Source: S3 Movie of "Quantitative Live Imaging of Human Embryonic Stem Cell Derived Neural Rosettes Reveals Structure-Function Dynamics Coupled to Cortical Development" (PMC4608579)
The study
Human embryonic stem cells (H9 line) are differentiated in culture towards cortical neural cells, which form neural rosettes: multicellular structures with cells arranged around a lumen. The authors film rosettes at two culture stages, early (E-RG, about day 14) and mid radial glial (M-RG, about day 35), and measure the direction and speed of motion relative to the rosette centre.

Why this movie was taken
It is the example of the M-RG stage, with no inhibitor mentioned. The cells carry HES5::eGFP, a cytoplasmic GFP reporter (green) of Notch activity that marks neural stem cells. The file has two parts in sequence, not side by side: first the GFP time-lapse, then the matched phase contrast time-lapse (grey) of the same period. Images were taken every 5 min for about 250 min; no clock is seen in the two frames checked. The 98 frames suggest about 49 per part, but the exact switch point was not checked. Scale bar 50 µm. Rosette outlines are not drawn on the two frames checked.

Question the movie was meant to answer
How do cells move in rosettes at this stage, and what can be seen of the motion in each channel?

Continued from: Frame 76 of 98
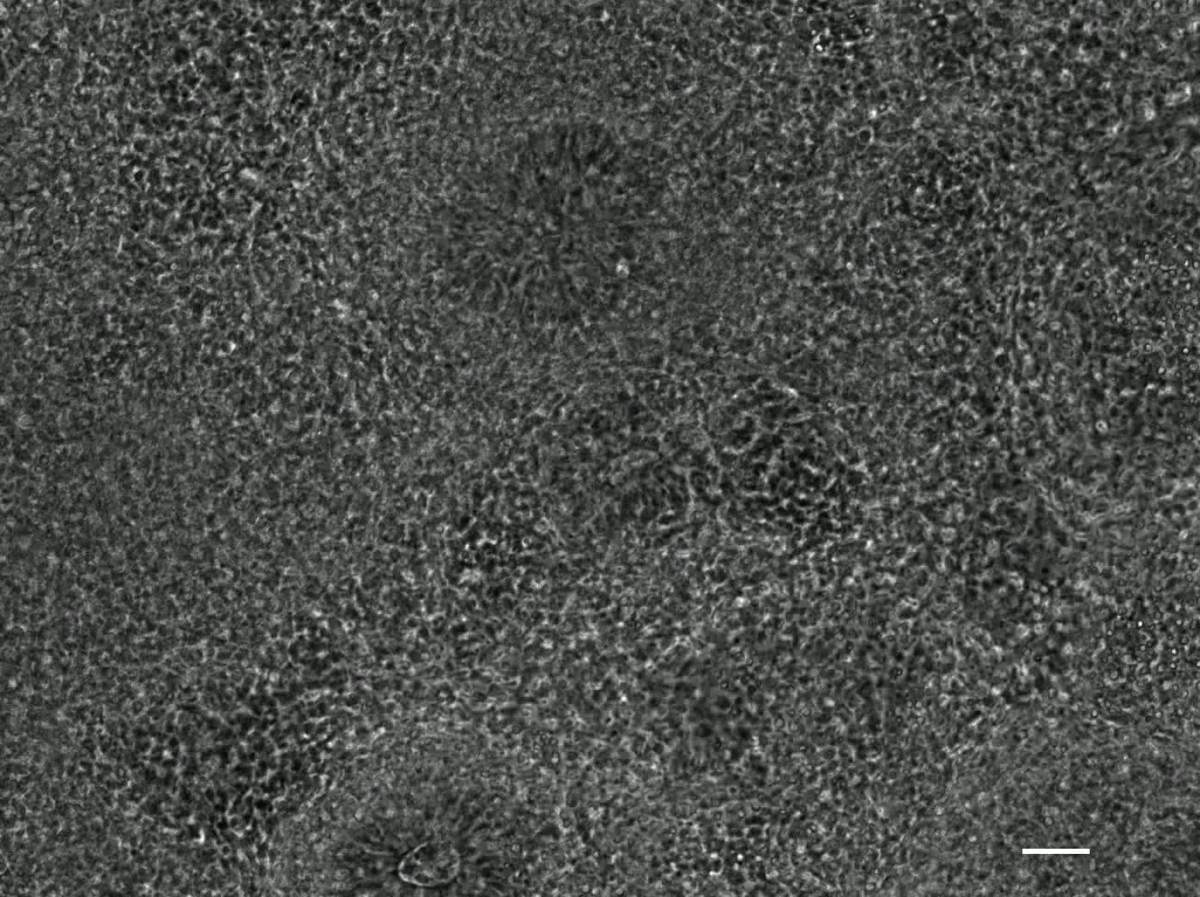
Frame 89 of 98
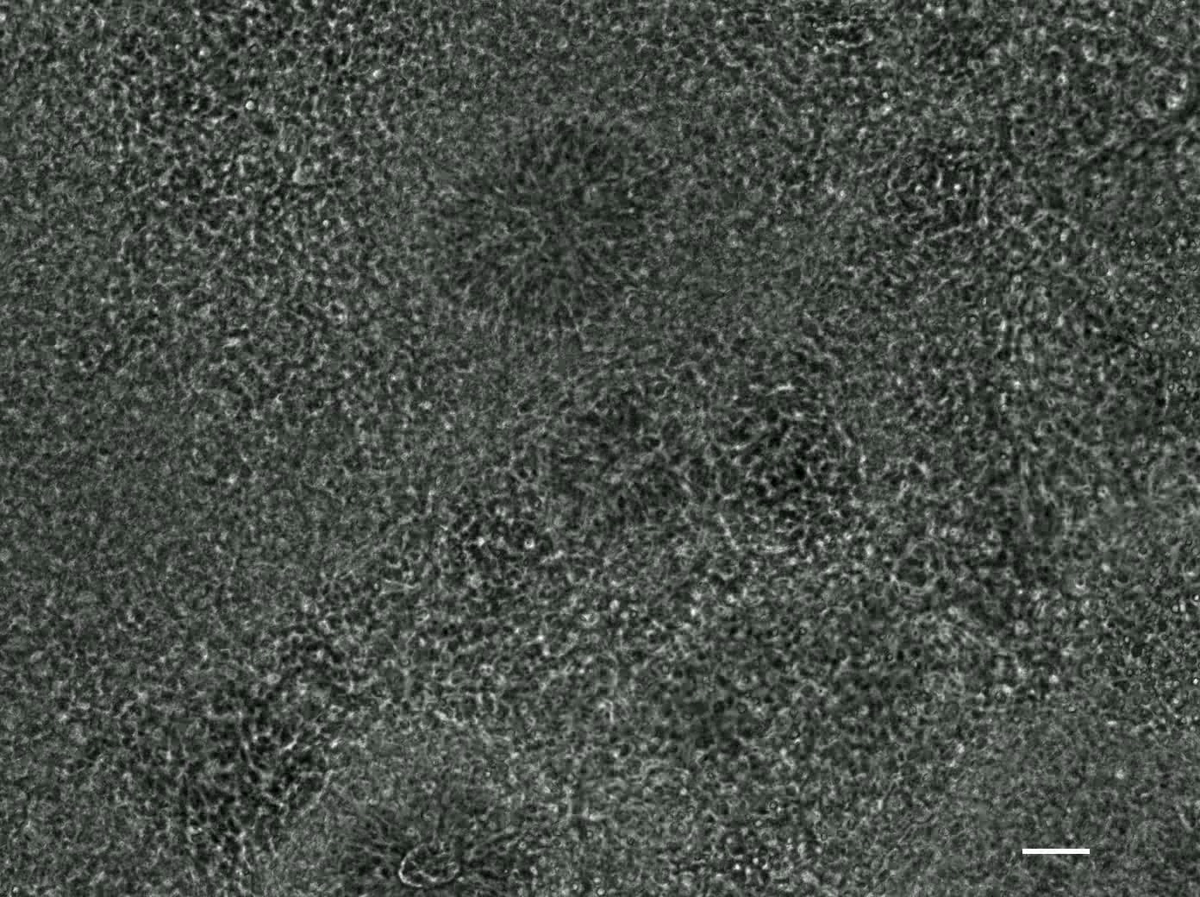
The main rosette's progenitors keep their radial alignment past three hours in phase contrast, so their apical anchorage still channels movement. The phase-bright body goes on outward along the same radius, slowing to reach about 62 µm from the centre at 165 minutes, then slips back to 55 µm, appears as two adjacent bright pieces around 175 to 180 minutes, and fades. It lies far from the lumen, so an ordinary apical division is unlikely; a dying cell breaking up or a basal division remain possible. On the opposite side the crescent-edged body reaches nearly 100 µm, the rosette's outer limit, and loses contrast. Both show outward, basalward travel without rotation.

The reporter-poor rosette's lumen keeps its outline at a steady width while the bright profiles inside and along its upper rim rearrange, so the cavity is stable and its lining or contents are moving, unless focus accounts for it.

The row of dark profiles in the GFP-positive cluster loosens. The dense group beside it blurs midway and then regains its round outline, which weakens the idea of progressive packing. Farther out, slender bright processes along a tissue boundary fade and the cells there reorganise within tens of minutes, probably through migration or process remodelling without a shared direction.

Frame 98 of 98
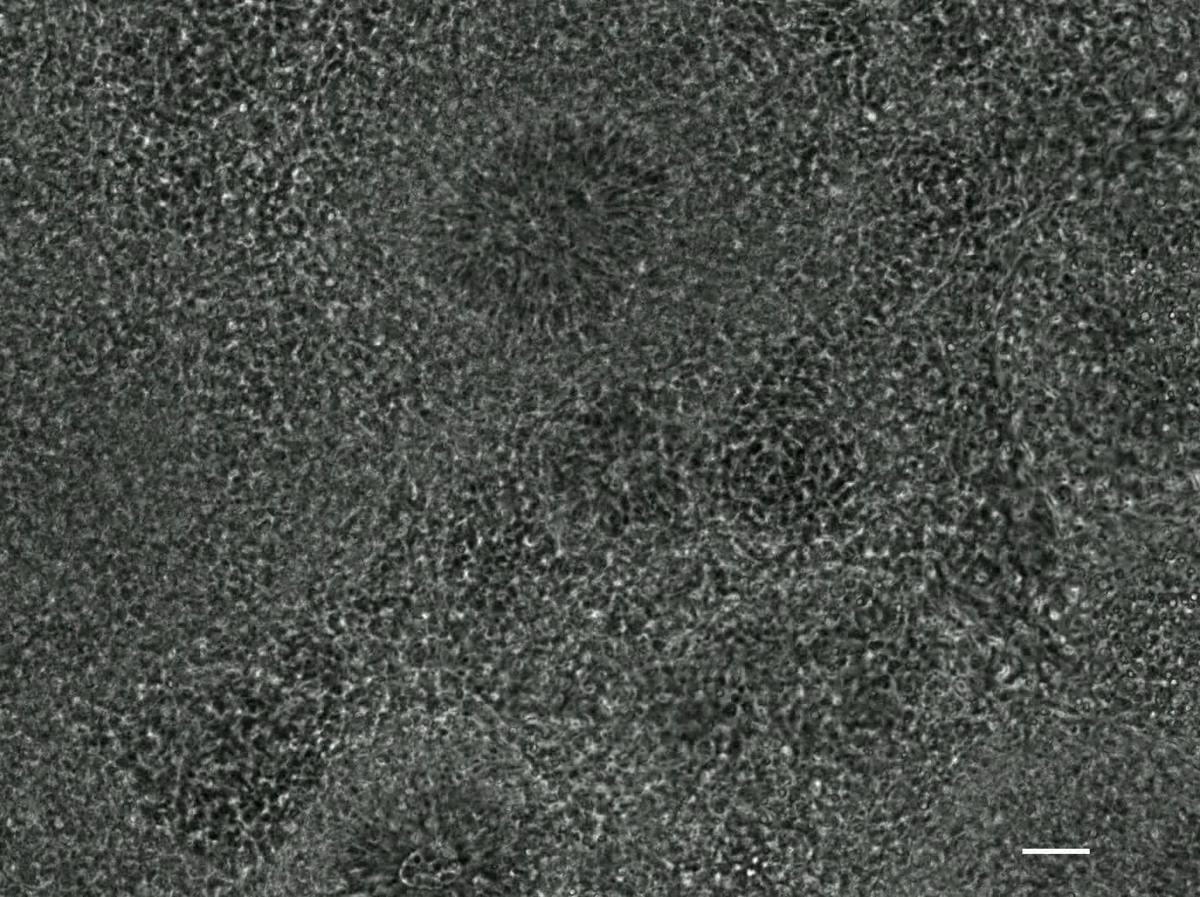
The main rosette's progenitors stay anchored around the same centre to the end of the four-hour phase record. Their radial striations persist with the same sharpness while the dark profiles between them change, without visible rotation, which fits nuclei and cytoplasm shifting along fixed apicobasal axes. In the last 20 minutes a phase-bright body lies again on the radius of the earlier one and moves outward from about 60 to 67 µm; it may be the same object back in focus.

In the reporter-poor rosette, the lumen keeps its outline, still about 45 µm wide, with small profiles inside it, so there is neither lasting growth nor collapse. In the dense group between rosettes, cells form curved, nearly concentric rows in the last few frames, and the GFP of the same period shows faint reporter-positive cells curving around that area. They could be packing around a centre, but no lumen is visible.

Along the outer tissue boundary, slender cells or processes appear, shift and fade within 10 to 20 minutes, faster than the rosette's overall shape changes.

Together, the channels show persistent radial order with internal remodelling and a slow outward bias. GFP selects HES5-expressing cells and phase reveals all their neighbours, but labelled nuclei are needed to say which cells travel and in what cell-cycle phase.

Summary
Radial glia-like progenitors form a rosette by pointing their apical ends at a shared lumen, where junctions probably anchor them. In neuroepithelia generally, this lets nuclei travel along each cell while the tissue keeps its shape. In the GFP part (frames 1–49, 0–240 min), HES5-reporter-positive processes converge on a tiny lumen that stays within about 2 µm of its place, and the spokes do not rotate. The texture between them drifts slowly outward, most strongly in the second hour. In the neighbouring cluster, a curved strand grows in the first 95 min and then persists, and processes fan toward a small dark focus, so this is probably a small or tilted rosette.

The phase part returns to time zero (frames 50–98). It confirms the radial alignment and reveals dense tissue in the GFP-dark areas, including a second rosette whose lumen stays about 45 µm wide. In the main rosette, two bodies can be followed along fixed radii. One sweeps inward and then returns outward; the other moves outward for about 100 min. I saw no identifiable division.

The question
The movie answers it in large part. Motion in the rosette runs along radial tracks around a fixed centre, without visible rotation or dispersal. GFP isolates HES5-expressing cells and shows a net outward shift averaging 0.04 µm/min in every quadrant, against almost none elsewhere (compare frames 14 and 27). Its cytoplasms merge, so single cells are not resolved. Phase includes unlabelled cells. Its average outward shift is weaker (0.02 µm/min), but single bodies go outward at 0.3–0.6 µm/min (frames 58–83), and one goes inward at over 2 µm/min (frames 62–65). These averages favour slow, persistent motion and would miss brief fast inward moves, so they do not mean that more cells travel outward. The rosette's contents turn over at least as fast in phase as the tissue outside; its plan is what lasts. Nuclei are unmarked, so interkinetic migration remains an inference.

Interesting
1. A rosette with an open lumen forms in tissue with no detectable HES5 reporter (GFP-dark in frame 1; phase frames 50–98). At this stage many progenitors in this line are HES5-negative (PMC4383005), but the cells might also use other Notch targets, have silenced the reporter, or belong to another epithelium. I am confident of the mismatch, not its cause. Staining for GFP, HES5, TBR2, PAX6, SOX2 and ZO-1 would help.

2. A phase-bright body rushes about 37 µm inward, rounds up 35 µm from the centre, and returns along the same radius more slowly (frames 62–83). The path resembles interkinetic migration, but it stops short of the lumen and ends as two pieces, so a dying cell moved by its neighbours is equally plausible. Labelled nuclei plus a caspase reporter would decide.

3. The reporter-positive cluster fans toward a focus in GFP (frames 27–49) and forms concentric arcs in phase (frames 65–73); a dense group beside it shows curved rows at the end (frame 98). The first is probably a small or tilted rosette; for the second my confidence is low. Confocal stacks with N-cadherin and ZO-1 staining would test both.

